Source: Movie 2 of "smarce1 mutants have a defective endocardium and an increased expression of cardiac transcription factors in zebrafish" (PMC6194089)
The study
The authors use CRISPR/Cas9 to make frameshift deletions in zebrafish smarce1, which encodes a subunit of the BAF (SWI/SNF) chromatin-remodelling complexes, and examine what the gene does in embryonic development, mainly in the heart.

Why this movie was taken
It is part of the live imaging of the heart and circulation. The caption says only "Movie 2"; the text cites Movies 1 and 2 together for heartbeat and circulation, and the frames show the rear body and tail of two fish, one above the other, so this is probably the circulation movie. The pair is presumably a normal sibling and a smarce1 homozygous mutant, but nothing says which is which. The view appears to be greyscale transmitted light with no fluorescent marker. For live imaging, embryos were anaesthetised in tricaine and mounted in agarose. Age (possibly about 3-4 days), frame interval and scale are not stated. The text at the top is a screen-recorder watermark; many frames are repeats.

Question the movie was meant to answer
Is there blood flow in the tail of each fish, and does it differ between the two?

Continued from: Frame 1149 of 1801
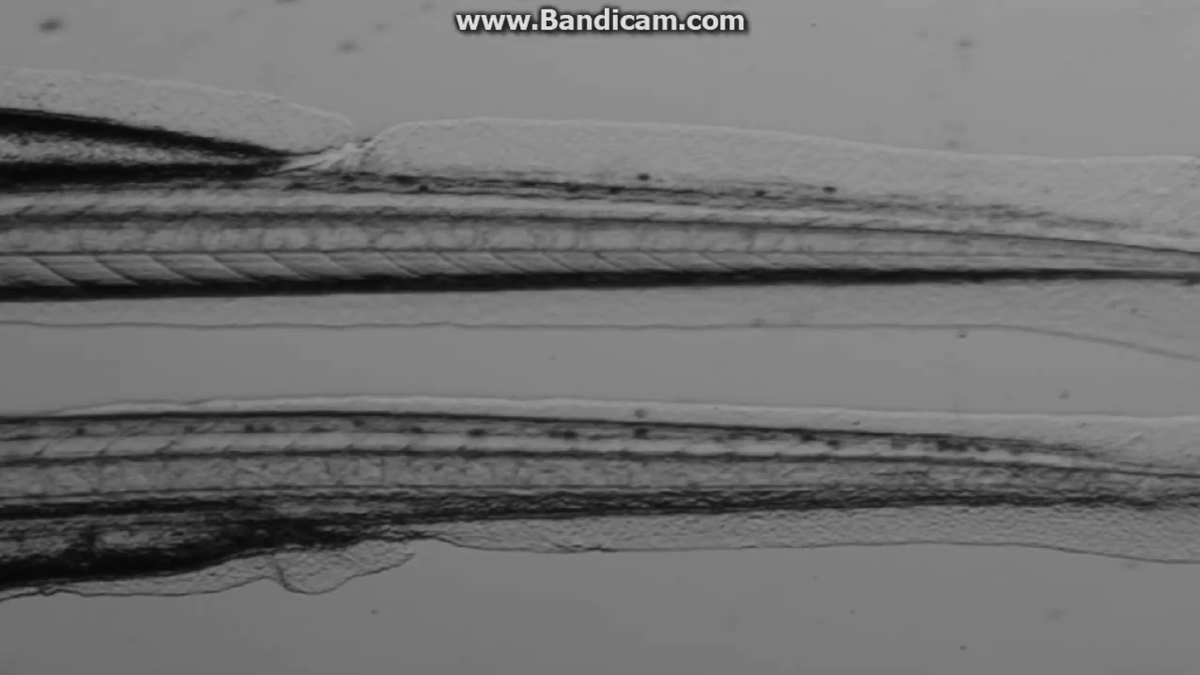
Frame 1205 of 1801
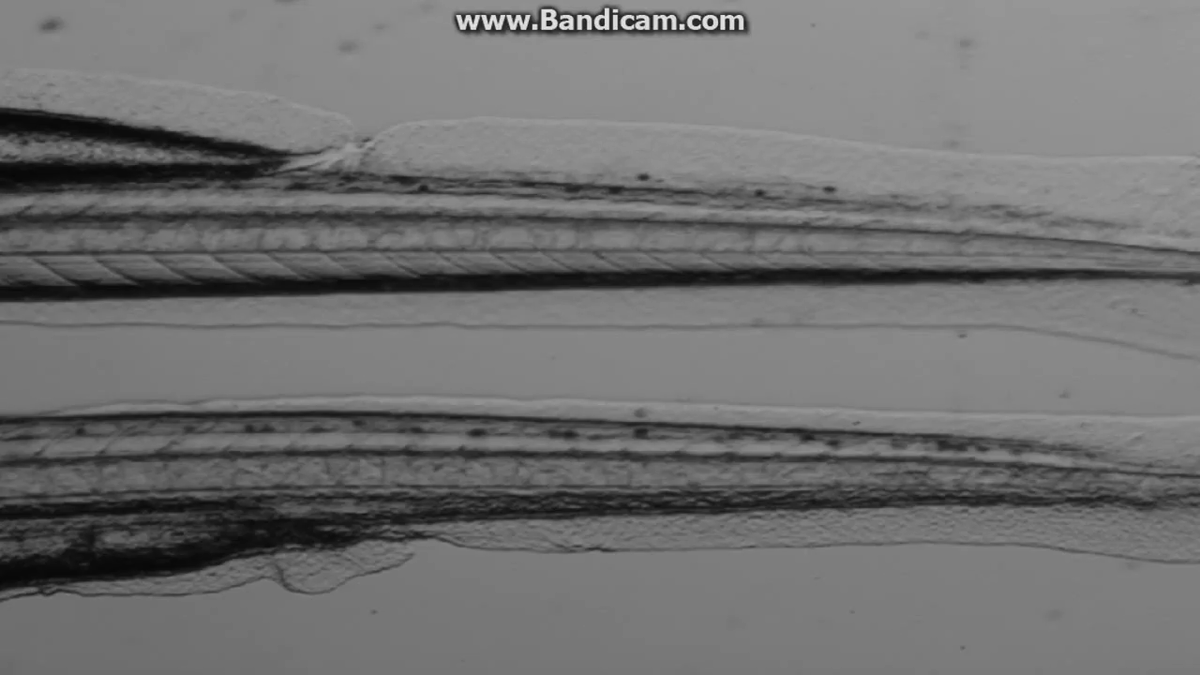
A strong surge of blood passes down the upper fish's caudal artery in this short interval, and its intersegmental vessels are busy as well. The change then eases as the arterial cells slow. Flow in zebrafish caudal vessels normally alternates between fast and slow movement with each heartbeat (PMC2664803), so the pulse shows that the heart, out of view, is contracting forcefully enough to transmit pressure to the tail. The caudal vein carries cells back toward the head at the same time, and the melanophores beside it stay fixed.

The lower fish shows no comparable surge. Its arterial cells move on by a fraction too small to notice by eye, with no visible burst of speed. Either its heart is not transmitting a pulse this far, or each pulse displaces the column too little to resolve.

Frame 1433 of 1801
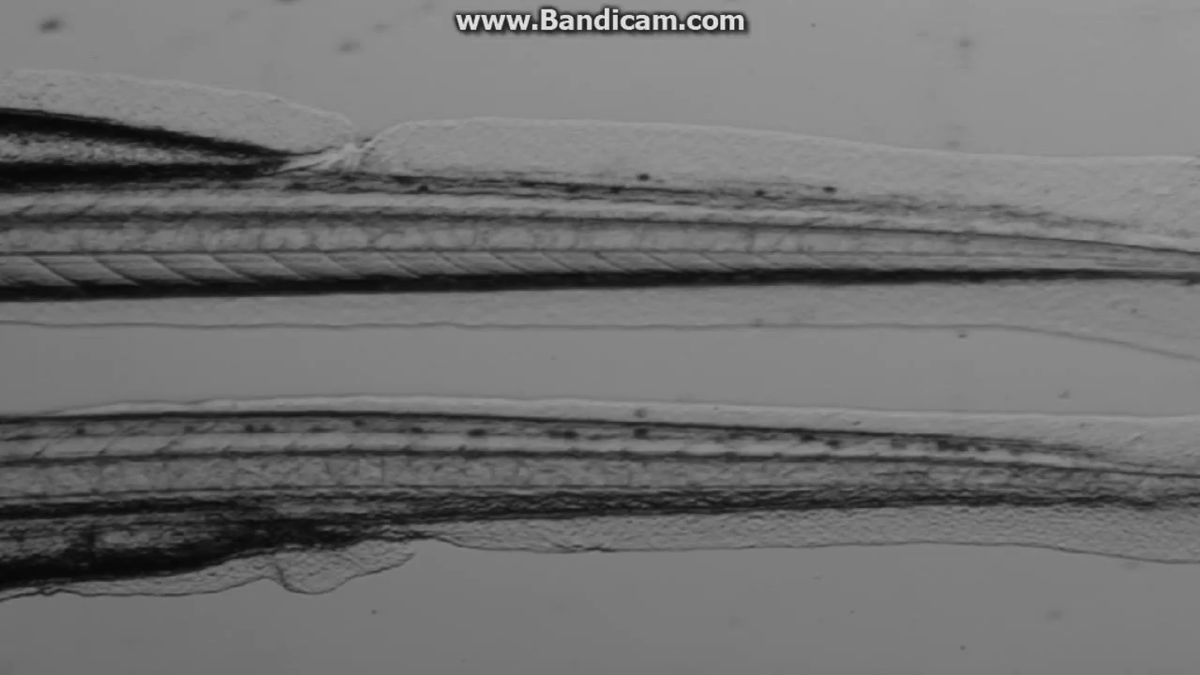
Over this longer interval the upper fish's artery goes through about three cycles of fast and slow flow, with the vein and intersegmental vessels carrying cells throughout. Its circulation shows no sign of failing.

The lower fish's arterial cells advance tailward by only about a twentieth of a muscle segment in the same time. The pigment differs between the fish: the upper one's dorsal melanophores form a dense, continuous stripe, while the lower one's include separate spots and its ventral band is darker. This could reflect body roll, or differences in melanophore number or melanin spread. It limits what can be seen of the lower fish's vein, but it does not explain the difference in flow, because the lower artery is exposed beneath the notochord and its cells can be watched almost standing still.

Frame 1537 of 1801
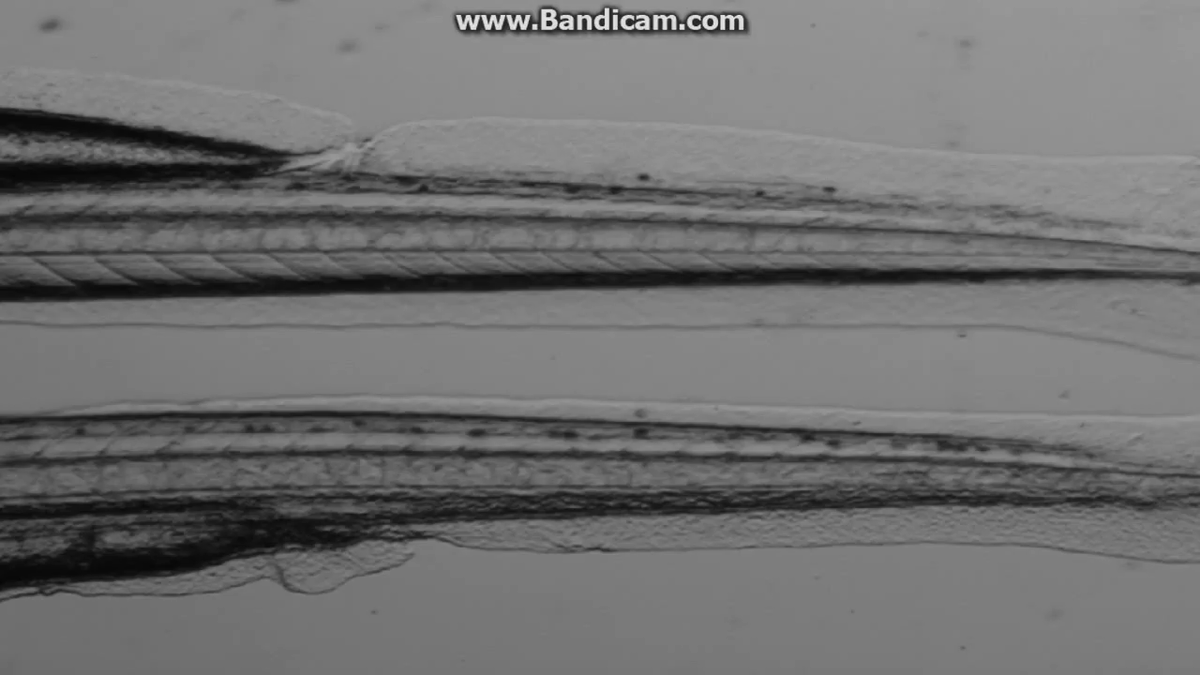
The upper fish's vessels carry a steady traffic of red cells past fixed tissue. Cells move headward through more than one channel ventral to the artery, with melanophores and other stationary texture between them. In zebrafish larvae generally, this region is the caudal haematopoietic tissue, a vascularised niche where blood stem and progenitor cells expand among stromal cells (PMC5353684). Such resident tissue probably supplies the stable background against which the flowing cells change.

The lower fish's band has a similar fixed background, but its blood moves so little that almost everything there appears stationary; only the arterial cells can be followed, creeping tailward. If its flow has been this weak for long, the niche would receive little blood-borne supply and few newly arriving progenitors, though nothing here reports its blood-cell production.

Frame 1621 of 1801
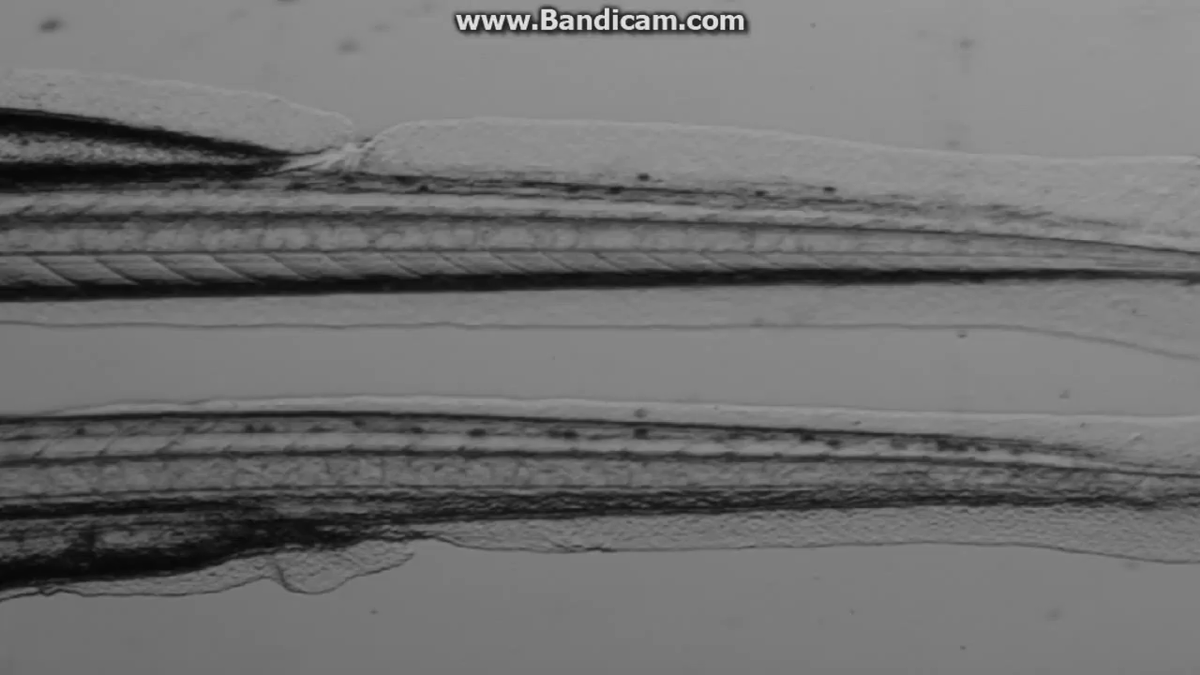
The upper fish's heart keeps sending blood down the tail: arterial cells surge and slow on their way toward the tip, and venous cells return. The streaks near the tail tip change because red cells are passing there. The dark dash beside a pigment spot nearer the vent fades and deepens within the interval while the pigment spot stays constant. Whole pigment cells do not come and go this quickly, so red cells moving through that venous channel are the likelier cause.

In the lower fish, the arterial cells make another very small advance toward the tail tip. The even, persistent creep shows that the fluid is not completely static, but it would take many times this interval to move a cell past even one muscle segment. Neither tail pools or drains blood.

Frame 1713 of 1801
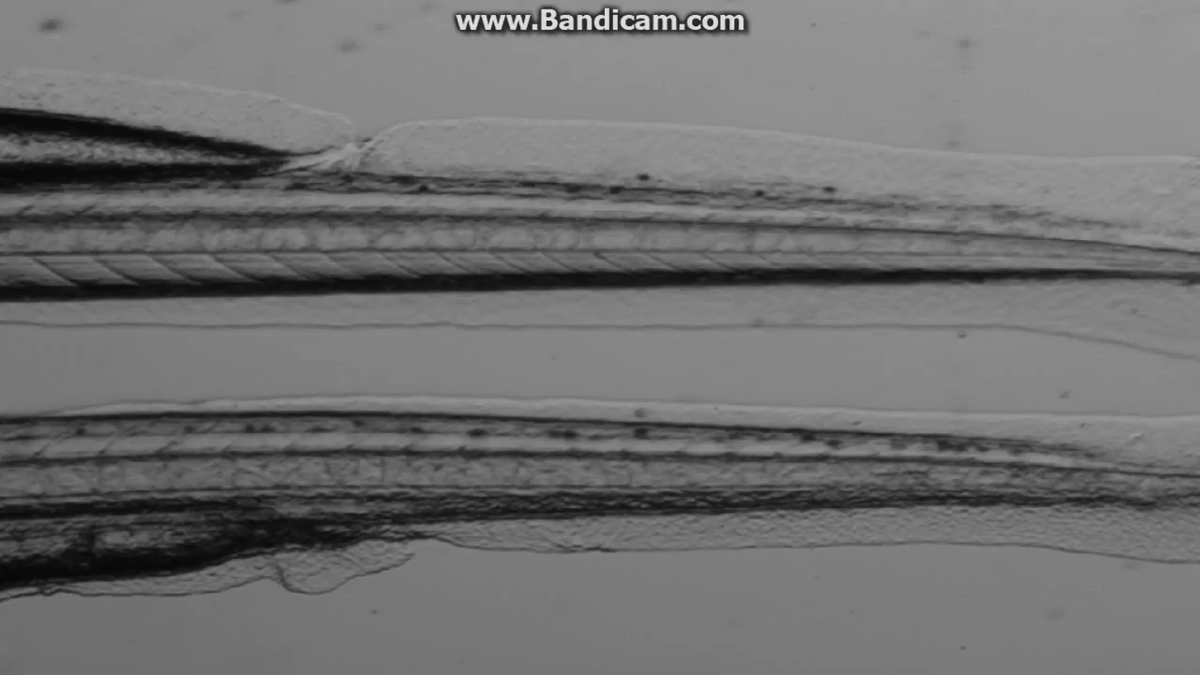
Blood continues round the upper fish's tail, tailward in the artery, through the turn at the tip and strongly headward in the vein. The dash beside the pigment spot nearer the vent is distinct again, which fits successive red cells using the same narrow channel rather than one cell that left for good. The walls between the notochord's vacuolated cells look slightly crisper at the end; no blood runs there, and the accompanying image refresh does not account for directed movement along the vessels.

The lower fish's arterial cells stay close to where they were, creeping on in the same direction. Its melanophores keep their arrangement and no cells pass between the muscle segments. The difference in perfusion between the two fish is thus maintained without any recovery in the lower one.

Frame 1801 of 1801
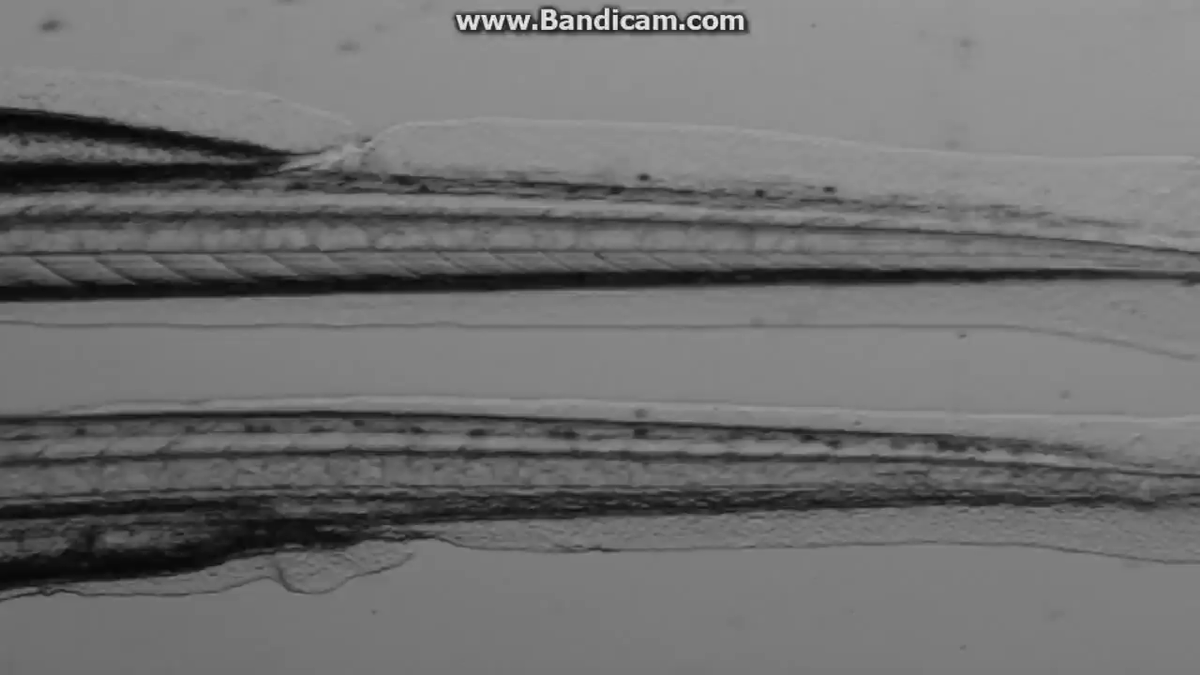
The movie ends with blood still flowing briskly through the upper fish's tail and barely moving in the lower fish's. In the upper fish, arterial surges, venous return and intersegmental traffic continue almost to the last moment. The very last frame softens everywhere, including muscle boundaries and notochord, so that change is loss of image detail rather than a change in blood.

Over the whole recording the upper artery surges about 22 times, while the lower fish's arterial cells creep only a little more than half a muscle segment toward the tail tip and its venous texture about a quarter of a segment toward the head. Neither tail pools or drains blood, and the axis, muscle and fin folds of both fish keep their form. Severely reduced perfusion with an apparently open circuit fits weak pumping. If the lower fish is the smarce1 mutant, which is likely but not marked, this is the result expected from a failing heart rather than from a tail that formed no vessels.

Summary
In zebrafish larvae generally, the heart drives red cells tailward through the dorsal aorta and caudal artery beneath the notochord, and the caudal vein returns them. Intersegmental vessels serve the muscle. Unlabelled red cells reveal flow only by moving.

Throughout frames 1 to 1801, the upper fish has vigorous circulation. Red cells run tailward in its caudal artery in surges about every 80 frames, turn near the tail tip and return headward through several venous channels. They also pass through most intersegmental vessels, several neighbours carrying flow in opposite directions. A dark dash beside a pigment spot that comes and goes (frames 721, 1045, 1621, 1713) lies in a venous channel and probably marks passing red cells.

The lower fish has almost no flow. Separate dark cells along its artery creep tailward by a little more than half a muscle segment in the whole movie, at least thirty times slower than the upper fish's arterial cells in their slow phase. Texture in its venous band creeps headward by about a quarter of a segment, and no cells pass between its muscle segments. Both bodies stay still, and neither tail pools or drains blood. Brief freezes (frames 245 to 269 and 749 to 769) are repeated images, not cardiac pauses. Frame interval is unknown, so speeds are relative.

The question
Yes, the two fish differ clearly. The upper tail is well perfused from first to last; the lower tail is nearly stagnant but not completely still. Change along the upper artery is more than ten times that in its notochord, whereas the lower vessel band is no more active between neighbouring frames than its notochord. Pigment cannot explain the difference, because the lower artery's cells are visible and can be followed as they creep.

The genotypes are unmarked. In Movie 1, however, two fish lie in the same arrangement and are probably the same pair: the lower one has a swollen pericardial sac and a small heart that contracts briefly about every 155 frames, against about every 66 in the upper one. The lower fish is therefore probably the smarce1 mutant, with weak, slow pumping as the likely cause. Another smarce1 mutant also has reduced cardiac blood flow at 96 hours (PMC12426013). One pair of fish cannot establish how consistent the defect is.

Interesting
First, the lower fish's blood creeps in opposite directions in artery and vein (frames 1 to 1801). A weak heart acting on an open circuit would do this; pressure from mounting or local leakage could also move cells. I favour the first, with moderate confidence. Faster imaging of heart and tail together, and microangiography to test whether the vessels are open, would distinguish them.

Second, no red cells enter the lower fish's intersegmental vessels. Pressure may be too low, the vessels may lack lumens, or only plasma may flow. A fluorescent vessel reporter with injected tracer would tell, and smarce1 mRNA rescue would test whether the gene is responsible.

Third, the lower fish has a narrower ventral fin fold, uneven near the vent, and separate dorsal melanophores with a darker ventral band. Developmental delay, poor circulation, damage or body roll could contribute. The differences are visible but their cause is uncertain. Fin folds and melanophores should be measured in genotyped, stage-matched siblings.

